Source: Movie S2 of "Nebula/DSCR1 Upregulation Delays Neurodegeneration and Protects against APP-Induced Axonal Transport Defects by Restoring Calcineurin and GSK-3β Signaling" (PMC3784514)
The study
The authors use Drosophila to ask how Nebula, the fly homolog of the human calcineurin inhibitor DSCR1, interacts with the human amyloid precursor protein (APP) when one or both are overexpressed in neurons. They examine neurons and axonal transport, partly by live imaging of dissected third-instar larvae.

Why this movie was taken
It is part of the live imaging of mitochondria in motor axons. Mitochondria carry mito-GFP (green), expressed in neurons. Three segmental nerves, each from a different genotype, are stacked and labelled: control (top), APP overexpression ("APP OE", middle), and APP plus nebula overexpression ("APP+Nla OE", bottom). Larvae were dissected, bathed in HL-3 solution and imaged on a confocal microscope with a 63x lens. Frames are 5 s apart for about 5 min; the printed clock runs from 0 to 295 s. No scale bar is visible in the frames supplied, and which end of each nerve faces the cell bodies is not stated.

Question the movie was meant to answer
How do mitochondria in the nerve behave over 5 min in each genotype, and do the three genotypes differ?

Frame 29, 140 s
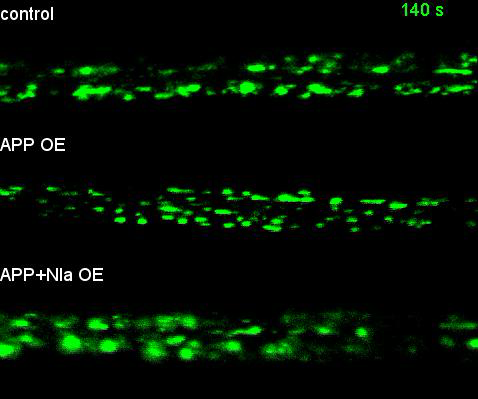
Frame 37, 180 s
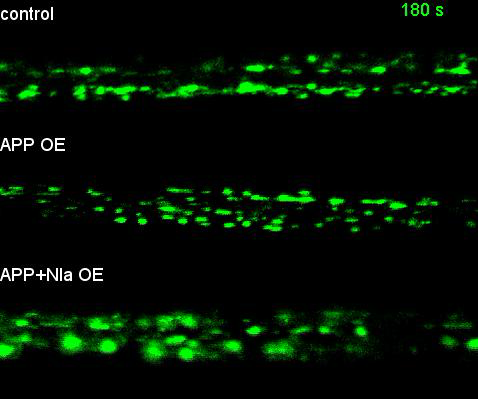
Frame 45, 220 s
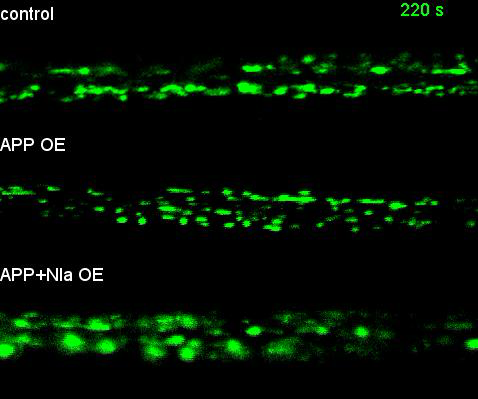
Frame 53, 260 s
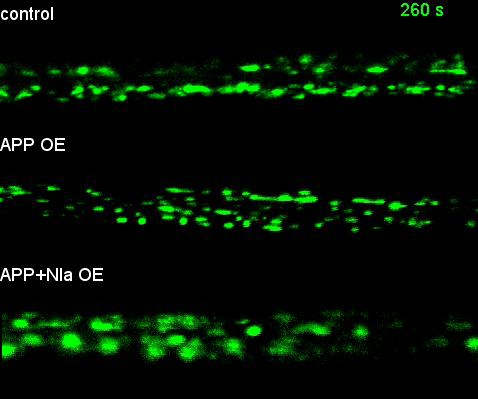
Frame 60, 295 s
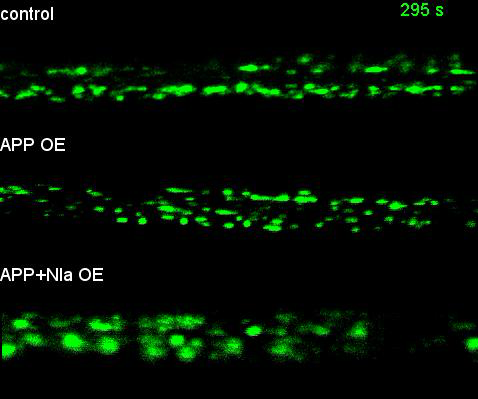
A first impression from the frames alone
A compact parked mitochondrion in an APP axon appears to break up and feed pieces to neighbours on both sides. Seen: a body at this site shortens to a compact form near 140 s and keeps it until about 200 s. It then spreads into fragments at 210-225 s. By about 240 s the rod on one side has extended toward this site, the rod on the other side has extended toward it too, and only a small remnant stays. The notes describe the spreading and the two departures separately; the timing and position suggest one event. Established knowledge: mitochondria can divide, and kinesin and dynein move them in opposite directions. Inference: a long-parked organelle may divide and its parts may engage opposing motors within about 30 s. That would mean APP axons retain working motors in both directions and that parking is reversible. A group of small mitochondria loosening, or bodies in overlapping axons separating, would look the same.

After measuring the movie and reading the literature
Two mitochondria meet, pause, and part
What looked like one parked mitochondrion breaking in two is best read as a travelling mitochondrion that joined a parked one for about 100 seconds before the two left in opposite directions, an encounter already drawn in the paper's own kymograph.

A motor axon is a narrow road on which mitochondria travel both ways and often stop beside one another. The first reader saw one compact, parked mitochondrion in the APP nerve loosen at 210-225 s, send a piece each way and leave a remnant. The departures are real: by 240 s one small body has reached the large rod on the left and another is moving to the rod on the right, with drift under 0.2 pixel and flat panel brightness. The parts hold 18,700 of the cluster's 20,100 units.

The earlier history changes the meaning. A mitochondrion enters from the right at about 25 s, passes two bodies and joins this site at 105-110 s. The 'remnant' is a docked spot visible from the first frame to the last. So the compact body was a cluster, and its assembly is seen.

Which piece is which is inferred, because the bodies are unresolved for about 100 s. The simplest reading is that the visitor went on left and the parked body left to the right. The site gained 4,840 units on arrival, and a body of 4,750-5,360 left. At two of two earlier meetings the visitor also moved on, and its partner returned to within 10% of its old mass. Some numbers go the other way. The visitor measured only 3,711 and 3,940 at those stops, and the parked body fell from about 8,500 to a right-hand gain of about 6,200. That is what exchange of material during a brief fusion would give. The mismatch shrinks at a higher threshold, so the test is ambiguous. I give simple meet-and-part 70% and transient fusion 25%. Nothing here can show mixing or tell one axon from two overlapping ones.

The source paper already plots the event. Its APP kymograph in Fig. 7A is this nerve, by visual match. Its tracing draws a retrograde line through the site to the large rod and an anterograde line turning there and leaving to the right, though the drawn lines part about 60 s early. The same figure reports reduced but continuing movement in both directions. The reader's broader points, that motors still work both ways and parking can end, therefore hold for this one event; division of a single parked mitochondrion is not supported.

Yu and colleagues described meetings of stationary and moving mitochondria in larval motor axons, including combined fusion and fission, and set aside overlaps without a size change as undecidable. This is one event in one nerve, Movie S1 cannot test it, and little is left as new.

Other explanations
1. Transient fusion then fission with exchange, about 25%. For: about 100 s of contact, a compacted shape (mass dips to 17,875 then returns to 20,099, partly attributable to saturation), and the mass mismatches above. Against: mismatches depend on threshold; no view of mixing; 5 s frames in a fully labelled nerve.
2. Division of one long-parked mitochondrion into daughters on opposing motors, as first written, about 4%. Against: the body was assembled about 100 s earlier by an arrival and the 'remnant' predates it.
3. Different, overlapping axons: not separately testable and included within the 70%; rows agree within about 2 px, which does not settle it.
4. Drift, focus, bleaching or splicing, about 1%.

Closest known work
PMC3784514 (source, opened): same nerve, same event plotted as opposing tracks; the encounter is not discussed in the passages read.
PMC4705540 (Yu et al. 2016, opened) is the nearest other paper: larval segmental nerves, mito-GFP; 27 of 35 fusion/fission events were between stationary and moving mitochondria, including combined fusion-fission likened to kiss-and-run, supported by photobleaching. It differs in single-axon label, 2 s frames and no APP. It requires a size change above threshold and excludes long overlap without one.
PMC3359327 (opened): fusion followed by fission in HeLa and MEF cells.
PMC5436889, PMC7186335, PMC13131845, PMC9389222: seen in search, not opened.
Left as new: only that one such meeting occurs in an APP nerve, and that is plotted in Fig. 7A.

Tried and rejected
Drift, bleaching, focus, repeated frames: do not account for it. Saturation: limited but may explain the dip to 17,875 while compact. Single-body fission: disfavoured by the arrival and the pre-existing docked spot. Mass test for exchange, repeated at four thresholds: ambiguous. Positive control for the mass measure: arrival and departure detected at 2 of 2 earlier meetings. Searches gave no title reporting APP-specific fission in fly axons; not exhaustive.

